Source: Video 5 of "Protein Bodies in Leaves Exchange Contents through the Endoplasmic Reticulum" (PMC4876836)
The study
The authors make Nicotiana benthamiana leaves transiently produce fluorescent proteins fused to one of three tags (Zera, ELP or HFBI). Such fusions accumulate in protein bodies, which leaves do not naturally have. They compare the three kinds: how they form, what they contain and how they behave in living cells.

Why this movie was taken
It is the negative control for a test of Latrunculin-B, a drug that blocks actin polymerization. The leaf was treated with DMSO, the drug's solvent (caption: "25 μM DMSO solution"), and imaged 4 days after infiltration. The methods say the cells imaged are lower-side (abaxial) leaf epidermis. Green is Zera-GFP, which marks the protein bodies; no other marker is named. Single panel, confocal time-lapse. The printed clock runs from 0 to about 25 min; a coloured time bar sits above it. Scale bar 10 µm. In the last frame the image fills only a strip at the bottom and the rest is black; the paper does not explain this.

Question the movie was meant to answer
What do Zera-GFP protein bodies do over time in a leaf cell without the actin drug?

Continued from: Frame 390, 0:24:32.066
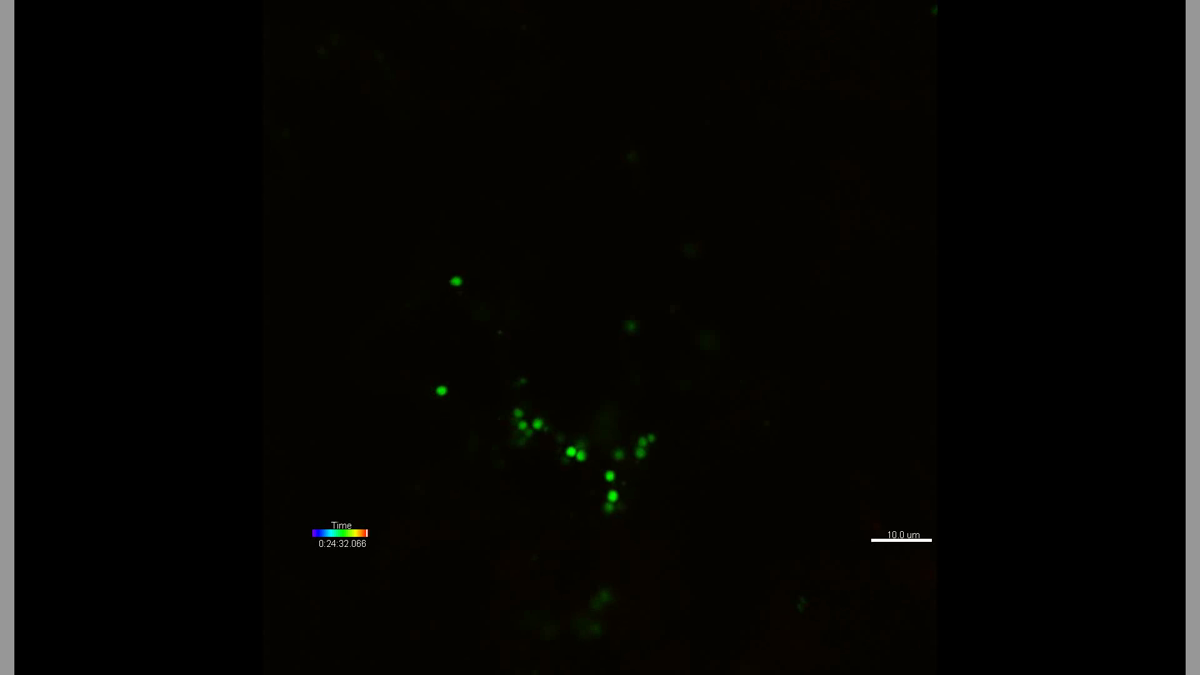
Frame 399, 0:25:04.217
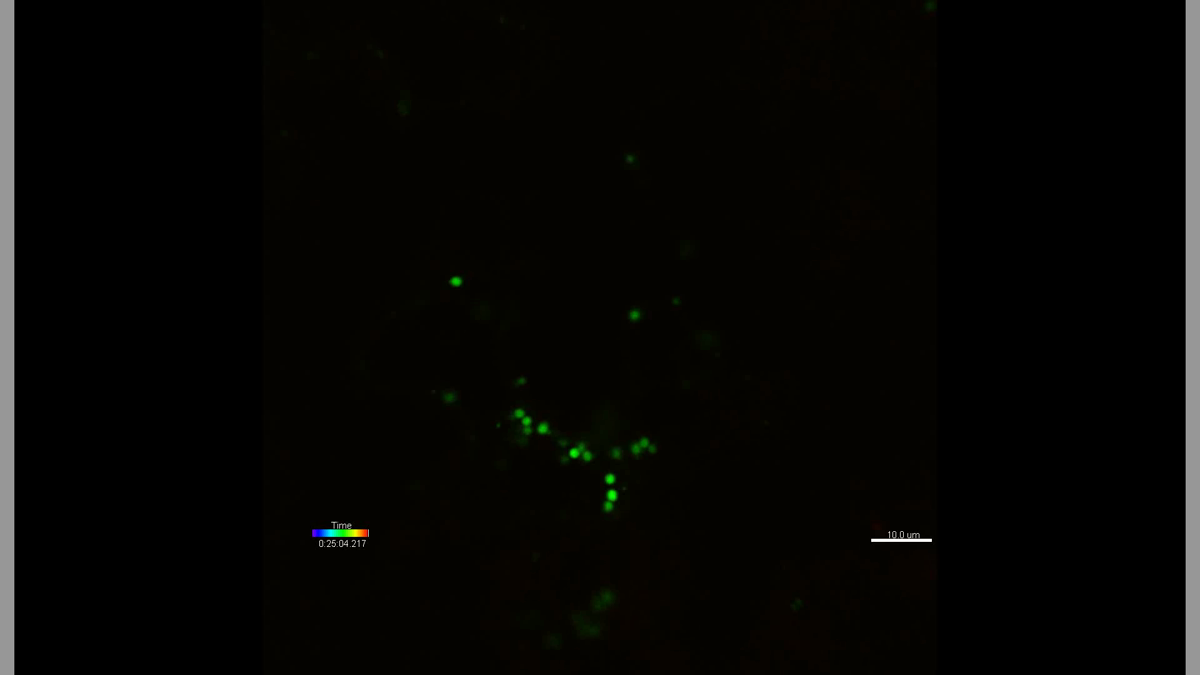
The cytoplasm keeps flexing its groups of protein bodies with only short movements. The right-hand file bends again: its outermost member drops nearly 2 µm, leaving three distinct bodies in an arch, which again suggests a flexible link such as a bending ER tubule. In the vertical trio, the upper member moves slightly away until 24:41, then closes its gap to about 2.7 µm without merging.

In the small group beside the string, a blurred body above the pair sharpens into a lobe between its two members by 25:04, while the faint lobe on the other side is still there. The group therefore holds at least four separate bodies at different depths, which favours overlap and defocus over fusion.

Movement in depth continues. A small body on the right is sharp by 24:39 and then fades almost in place, and another appears near the upper left by 24:50, then blurs. The left-hand isolated body dims while drifting about 2 µm, whereas two upper bodies sharpen near the end, one after shifting about 2 µm. These opposite changes argue against bleaching or tissue-wide loss of Zera-GFP, while the upper-left body stays bright and still.

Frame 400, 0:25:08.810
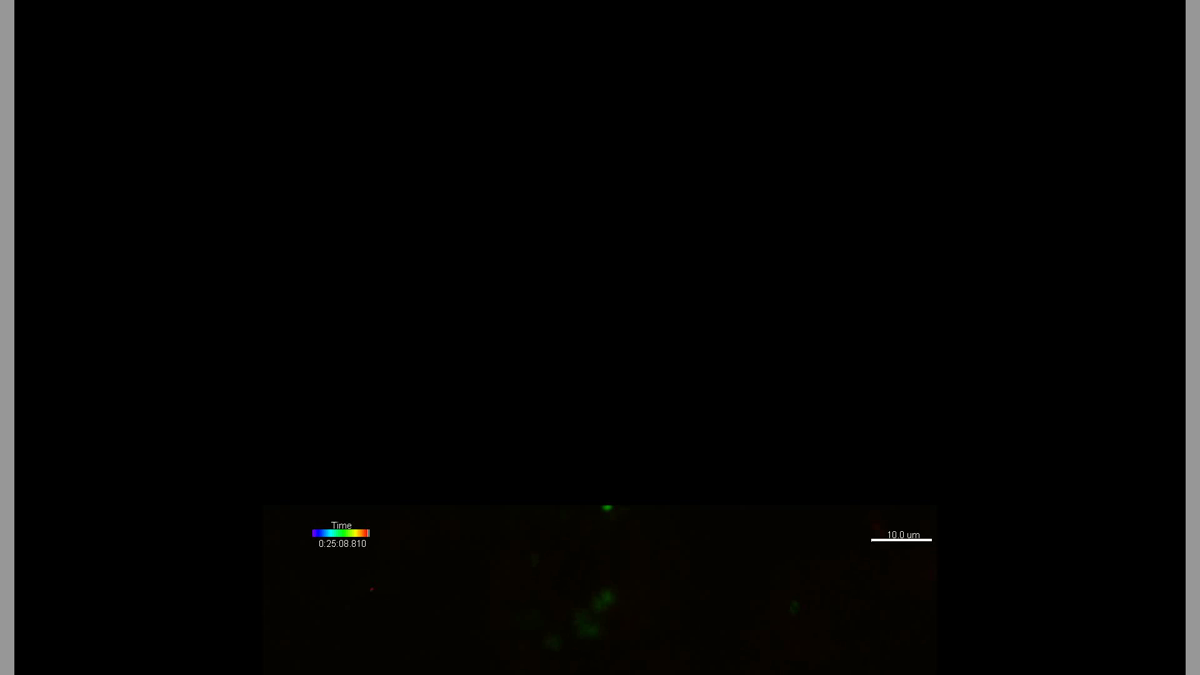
The protein bodies that can still be seen stay where they were over these 4.6 s. The three blurred bodies near the bottom and the small pair to their right hold position and brightness, and the sliver at the strip's upper edge matches the lowest member of the vertical trio. At the slow speeds typical here, a few seconds would bring less than half a micrometre of movement, so this stillness does not mean transport has stopped. The other bodies are not lost: a straight cut across the whole field points to an incomplete final image, so their fate is unknown.

Over the full 25 min, this DMSO-treated tissue keeps its Zera-GFP bodies largely discrete. They pause, creep and occasionally run, while contacts form and loosen without clear fusion. Myosin pulling along actin probably drives the directed runs, but only comparison with Latrunculin-B-treated cells can test that dependence.

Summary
Zera-GFP is packed into discrete bodies about 1–2 µm across. From other work, Zera fusions self-assemble inside the ER, so each body probably keeps an ER membrane. About two dozen bodies, some dim, are visible at 0:00. Averaging frames brings out very faint signal that outlines a lobed epidermal cell, strands, and a round haze about 10 µm wide with a dark spot, probably the nucleus and nucleolus; many bodies crowd around it. Over 25 min the bodies pause, creep and occasionally run, while close neighbours often stay put, so whole-leaf drift cannot explain the motion. Early bursts reach about 0.5–0.6 µm/s (1:27–1:39 and 5:28). Between 10:31 and 11:08 one body leaves its partner and crosses about 14 µm to the central group. From about 11:42, bodies near the bottom leave a resting triplet, form a file by 14:30, bunch by 15:07, and advance in turns by 18:08. Two bodies in succession run about 16–17 µm at 0.9–1 µm/s on nearly the same route (17:34–17:50 and 18:08–18:28). Contacts form and loosen without clear fusion. Most appearances and disappearances are probably focal-plane crossings. Myosin pulling on ER or cytoplasm along actin probably drives the runs, but neither actin nor ER is labelled.

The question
Without the actin drug, Zera-GFP protein bodies remain mobile for the whole usable recording. They move individually, mostly slowly and intermittently, with rare fast runs that reuse routes, and they cluster reversibly while staying largely distinct. The movie answers its own question well. Independent movement is clear at 1:20–2:01, 10:31–11:08, 11:42–14:30, 17:34–18:43 and 19:31–19:54, and late slow transport at 23:00–25:04. In the paper's companion movie of a leaf given Latrunculin-B, nearly every body holds its place for 11 min: images 11 min apart stay almost identical (correlation about 0.96), against about 0.1 here. That supports actin dependence, although each treatment is shown in one field. Identities are less certain here, because bodies cross a single focal plane; fusion or new assembly could be missed. The incomplete 25:08 image shows only the lower strip.

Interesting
1. Bodies queue, bunch and move in turns (13:37–18:08). They may share an ER tubule or cytoplasmic strand, with temporary holds. I am fairly sure of the queue but unsure of its cause. Image Zera-GFP with red ER and actin markers, and test whether dominant-negative myosin XI tails stop the advance.

2. Touching bodies separate or pivot rather than clearly merging (the string's end pair after 10:31; the triplet opening after 11:42; the upper-left pair parting by 21:09). Their ER membranes may keep the cores apart. I am fairly sure that contact is often reversible, less sure that fusion never occurs. Mix separately made red and green bodies by photoconverting some of them, then follow content exchange in fast z-stacks.

3. Two bodies run near 1 µm/s on almost the same route about 35 s apart, while neighbours stay nearly still, and the second later sets off again (17:34–19:54). Entry into a strand with aligned actin, or release from a tether, could explain it. I am sure of the runs but not of the track beneath them. Track many bodies in 3D with an actin marker, and compare speeds with ER flow and Golgi in the same cells.

